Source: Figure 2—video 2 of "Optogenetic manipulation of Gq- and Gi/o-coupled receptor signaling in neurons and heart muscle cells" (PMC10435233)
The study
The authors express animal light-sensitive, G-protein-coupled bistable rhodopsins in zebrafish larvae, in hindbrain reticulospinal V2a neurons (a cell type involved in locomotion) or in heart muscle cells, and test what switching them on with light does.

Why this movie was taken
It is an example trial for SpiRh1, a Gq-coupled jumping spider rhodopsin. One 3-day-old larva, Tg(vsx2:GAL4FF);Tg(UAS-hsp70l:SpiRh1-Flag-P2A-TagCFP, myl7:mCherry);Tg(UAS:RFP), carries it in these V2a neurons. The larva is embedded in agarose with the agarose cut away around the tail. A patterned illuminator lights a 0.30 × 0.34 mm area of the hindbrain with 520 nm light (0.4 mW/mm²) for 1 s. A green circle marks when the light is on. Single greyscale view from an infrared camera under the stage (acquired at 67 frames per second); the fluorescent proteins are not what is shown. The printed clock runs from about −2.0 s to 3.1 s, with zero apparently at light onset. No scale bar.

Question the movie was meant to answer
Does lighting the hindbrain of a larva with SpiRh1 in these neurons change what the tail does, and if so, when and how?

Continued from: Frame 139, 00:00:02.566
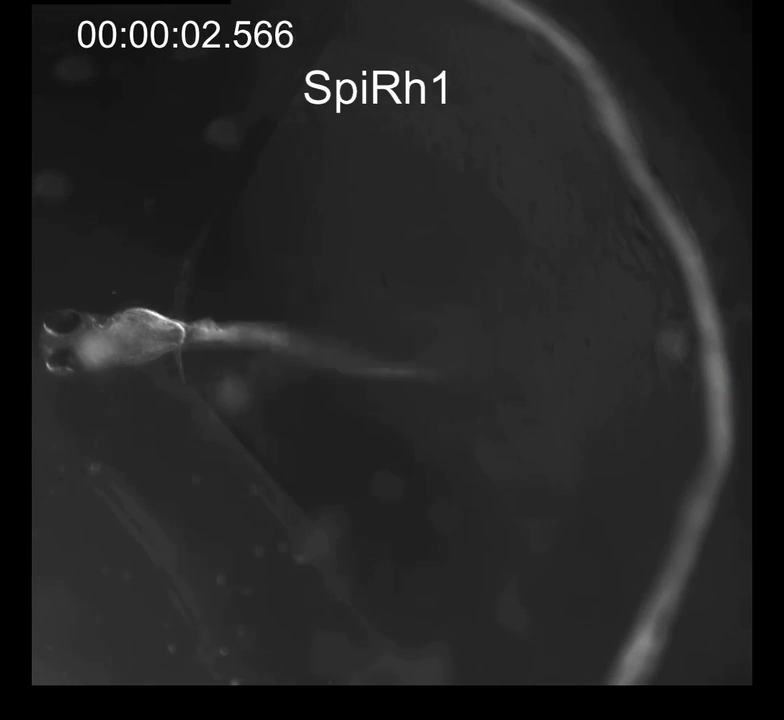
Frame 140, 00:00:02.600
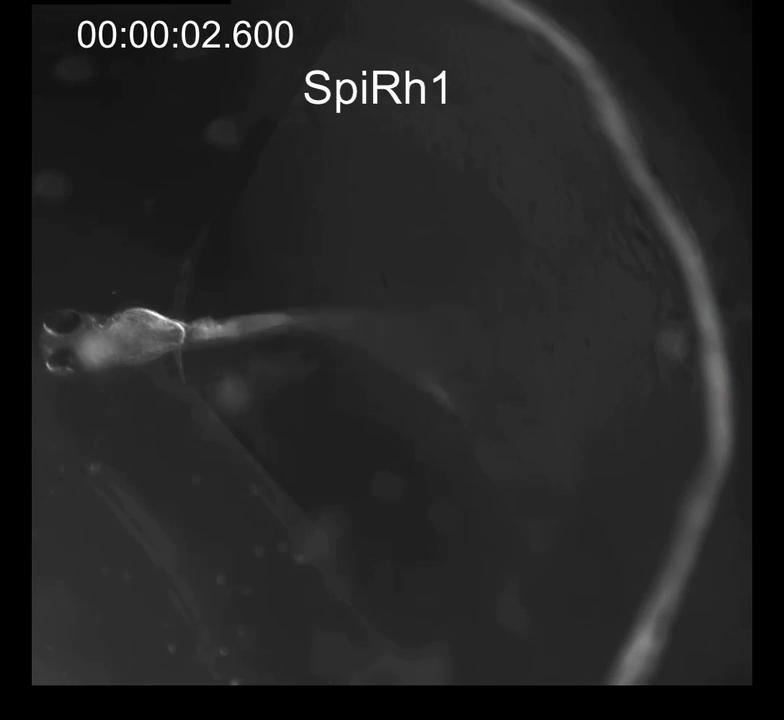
The larva keeps swimming 1.6 s after light-off, and its spinal circuits reverse the near tail within a single 33 ms step, so the bout has now lasted at least 0.83 s. At 2.566 s the near tail leaned slightly to one side. By 2.600 s it leans to the other, while the blurred far tail curves out to the side the near tail has just left. That is what a bend travelling tailward would give, with rostral muscle switching sides before caudal muscle, although a later beat could look the same.

This quick reversal supports the view that the slow switching noted earlier came from sampling. The far tail also swings wider than at 2.566 s, so its smaller bend then was probably a phase of the beat rather than weakening drive. Excitation of the swim circuit therefore still looks strong, probably through V2a neurons under lingering Gq signalling, but a self-sustained spinal bout remains possible.

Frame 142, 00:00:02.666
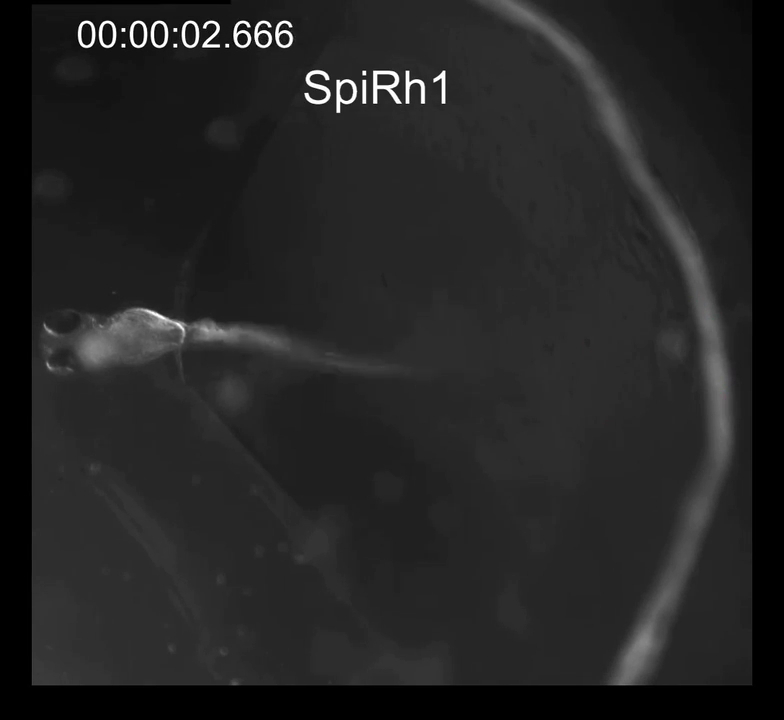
The larva keeps swimming about 1.65 s after light-off, and its spinal circuits again switch the near tail to the opposite side, so the bout has now lasted at least 0.9 s. The near tail leans to one side at 2.600 s and is almost level at 2.633 s, while the far tail still curves to the other side, though less steeply. By 2.666 s the near tail has swung to that other side and the far part bends back toward the body axis. Muscle along the tail therefore remains out of phase.

The postures at 2.600 and 2.633 s are alike, yet the far tail is blurred in both. A beat lasting close to one 33 ms step could produce such slow apparent change, as could a genuinely slower beat, so the rhythm remains unresolved.

The smaller far-tail excursion is probably a phase of the beat, not evidence of fading drive. Lingering Gq signalling in the V2a neurons remains plausible, but this interval does not test it.

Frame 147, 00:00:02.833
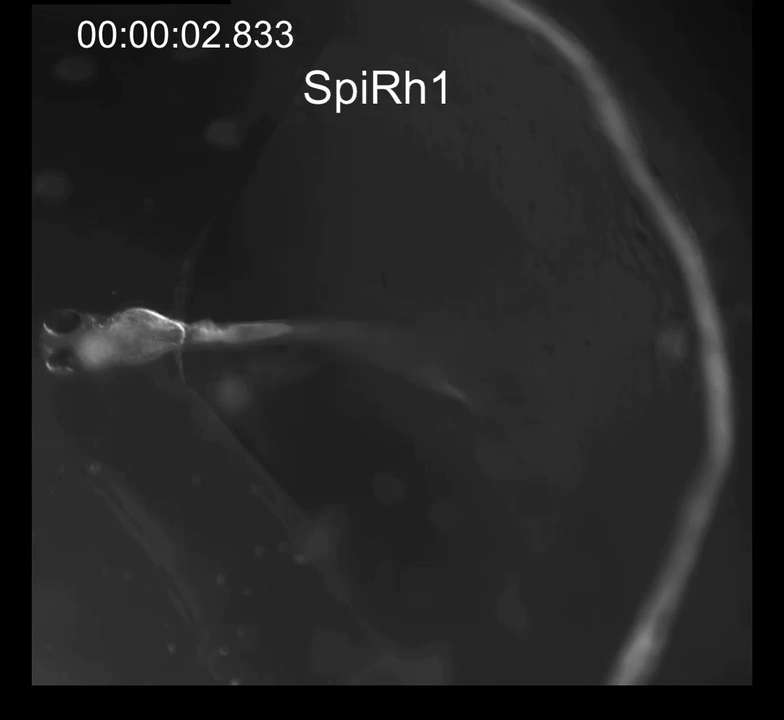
The larva keeps swimming about 1.8 s after light-off. Its spinal circuits still alternate left and right, and the bout has now lasted at least 1.07 s. From 2.666 to 2.766 s the far tail flips sides at every 33 ms step, and the postures at 2.666 and 2.733 s nearly match, as do those at 2.700 and 2.766 s. That repeat fits about 15 beats per second or, through undersampling, about 45. The faster rate is more usual for larvae and fits the blur, but the frames cannot choose.

The pattern then slips: at 2.800 s the far tail is still on the side it held at 2.766 s, and by 2.833 s it crosses while the near tail straightens. Beat timing has probably changed, possibly slowing, yet the wide far-tail swing shows no clear fading. Lasting V2a excitation through Gq could hold the rhythm on with a drifting rate, but a self-sustained spinal bout could drift too.

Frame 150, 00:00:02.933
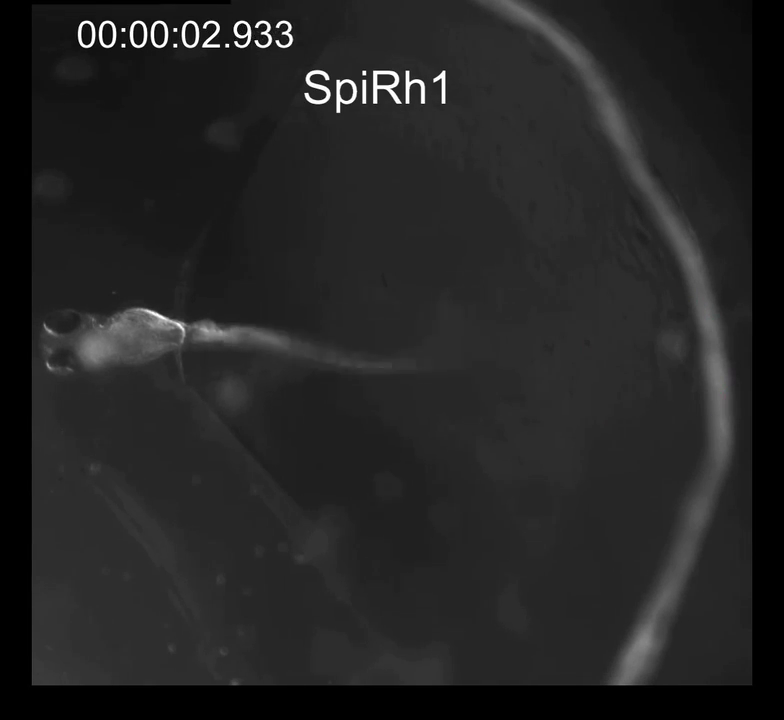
The larva keeps swimming about 1.9 s after light-off, and its spinal circuits now repeat two tail postures in turn, so the bout has lasted at least 1.17 s. At 2.833 and 2.900 s the near tail is almost level while the far tail curves out to one side. At 2.866 and 2.933 s the near tail itself leans to that side and the far part levels off. Muscle along the tail is therefore still contracting with a lag.

The 67 ms repeat is back, so the slip in the last note was brief and is weak evidence of slowing. These paired postures are not mirror images, however: the far tail lies on the same side in all four frames. Drive may now be stronger on that side, but unlucky sampling of a symmetrical rhythm could look the same.

The far-tail swing is slightly smaller at 2.900 s than at 2.833 s, and the tail is less blurred at 2.933 s. That could be early weakening, but it is too small to show that Gq-driven excitation of the V2a neurons is declining.

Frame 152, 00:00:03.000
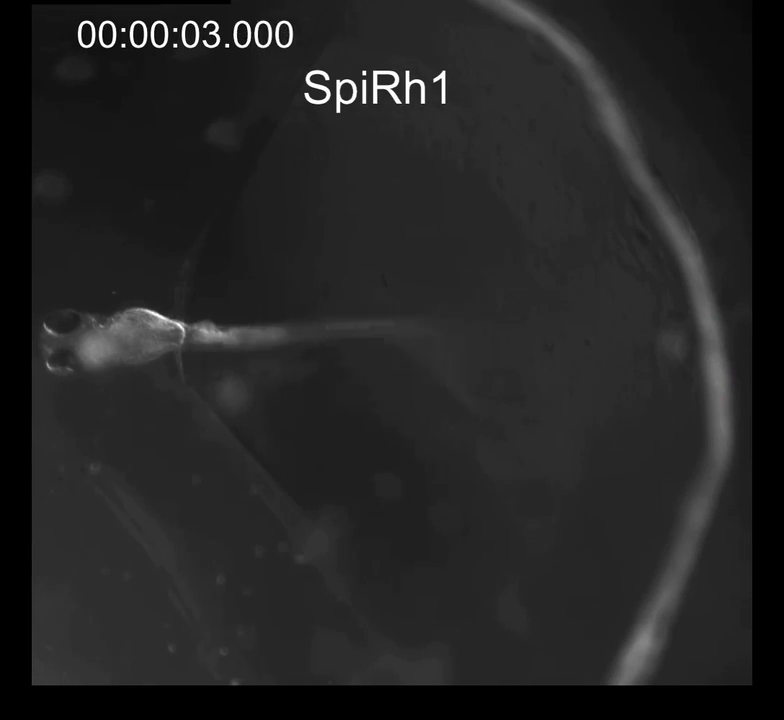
The larva is still swimming 2 s after light-off, and its spinal circuits are still sending the far tail to both sides, so the bout has lasted at least 1.23 s. At 2.966 s the near tail leans to the side it held at 2.933 s, while the blurred far tail sweeps widely to the other. By 3.000 s the near tail is almost level and the faint far tail curves back to the first side. The near tail is sharp at 2.966 s, so it was probably near a turning point while the more caudal part was moving fast, as expected if muscle activation lags along the body.

This weakens the last note's suggestions of one-sided drive and early weakening; both were probably sampling effects. Vigorous swimming that has now lasted somewhat longer than the pulse itself fits V2a neurons kept excited by lingering Gq signalling, but a self-sustained or spontaneous bout in this one trial remains possible.

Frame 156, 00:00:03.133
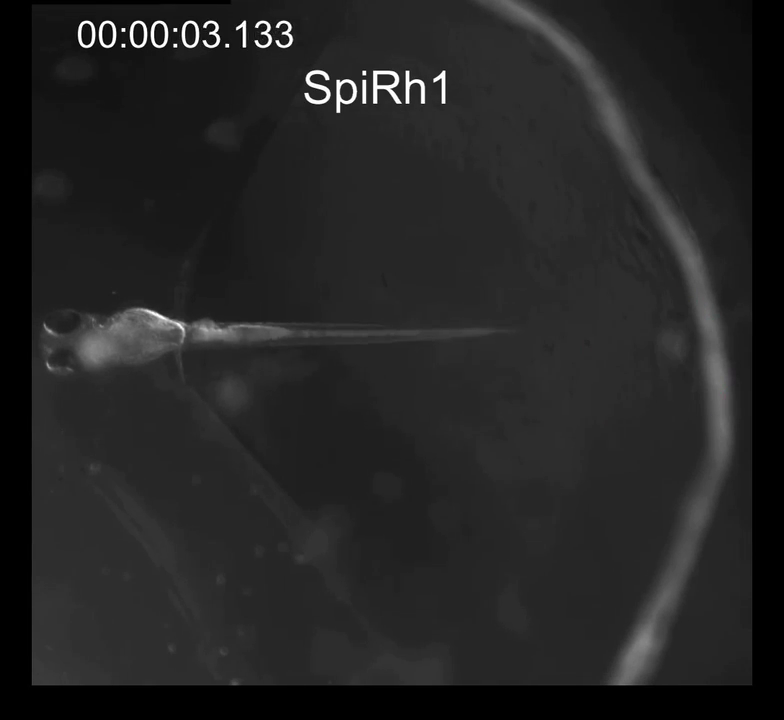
The larva's swimming circuit now stops and the tail comes to rest, about 2 s after light-off. At 3.000 s the far tail is still blurred as it curves to one side. By 3.033 s it is sharp and bends only gently to that side, and at 3.066 s the whole tail is almost straight but set slightly to the other side. It then creeps back toward its pre-light line through 3.133 s with no further beat, probably as the muscle relaxes. The beating therefore lasted about 1.3 s. The last bend is smaller, but the stop takes only one or two frames, with no long fade.

Such an abrupt stop fits excitation slipping below the level needed to sustain the spinal rhythm, probably as Gq messengers are cleared, active SpiRh1 is shut off or the V2a neurons adapt. It does not show that Gq signalling has ended. Less than 0.1 s without beating is seen, so a pause is possible.

In this trial, tail movement followed hindbrain light after 1.73 to 1.77 s and outlasted the pulse; linking it to SpiRh1 requires repeats and opsin-negative controls.

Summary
Reticulospinal V2a neurons in the hindbrain excite spinal circuits, which contract left and right trunk muscle in turn to make the larva swim. Here those neurons carry SpiRh1, which light should convert to a form that activates Gq. The tail is the only readout; Gq, calcium and spikes are not seen.

The larva rested with a straight tail from −2.0 s to light onset at 0 s, and stayed still through the pulse, which ended between 1.000 and 1.033 s. The tail was still straight at 1.733 s and first bent at 1.766 s. Strong bends to both sides, often S-shaped, followed in darkness. By 3.066 s beating had stopped, after about 1.3 s, and the nearly straight tail crept back toward its pre-light line until the movie ended at 3.2 s.

The late start probably reflects Gq signalling slowly raising V2a excitability until the spinal circuit was recruited, with active SpiRh1 or its messengers outlasting the light. The stop could mean that drive fell below threshold.

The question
The movie answers partly. Tail behaviour did change after the light: the larva went from rest to sustained swimming. No frame from 0 to 1.733 s shows a response; those at 1.733 and 1.766 s bracket a latency of 1.73 to 1.77 s from onset, or about 0.75 s after light-off. Frames from 1.833 to 3.000 s show bending to both sides, and those at 3.066 to 3.200 s show no further beats.

When the tail moved is clear, and how it moved is clear except for beat rate, which these frames, 33 ms apart, cannot resolve. Whether SpiRh1 caused it is not: one trial cannot exclude a spontaneous bout, which at this age can last about a second or longer (PMC8492062, PMC7029186), or a visual response. Companion movies fit a slow G-protein route: a channelrhodopsin in these neurons moves the tail within 0.07 s of light onset, while with the variant SpiRh1[S186F] vigorous swimming starts only about 2.9 s after onset of a 1 s pulse. They are single trials with other light. Repeats and opsin-negative siblings are needed.

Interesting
1. Swimming began abruptly after about 1.7 s of post-onset stillness. V2a drive may build silently to a threshold. I am moderately confident in this: in a companion recording, calcium signal in V2a neurons with SpiRh1 also stays flat for about 1.8 s of continuous blue light before rising, though in another larva. Imaging calcium and tail together, with varied light dose, could test it: more light should shorten the delay.

2. Swimming stopped within one or two frames, without a long fade, although a bistable pigment could remain active. SpiRh1 shut-off, messenger clearance, V2a adaptation or a spinal stopping mechanism could explain this. Confidence is low, because only about 0.13 s follows without a beat. Longer recordings, and blocking phospholipase C or opsin shut-off, would help.

3. The tail near the end of the yolk extension moved slightly from the first bend, then swung several times farther, first mostly to one side and from about 2.37 s mostly to the other. Growing drive with a changing left-right balance might explain this, or the larva might have shifted toward struggling, in which waves run headward in other work. Confidence is low, since sampling could mimic both the growth and the bias. High-speed video with motor nerve recordings along the body would show wave direction and recruitment.

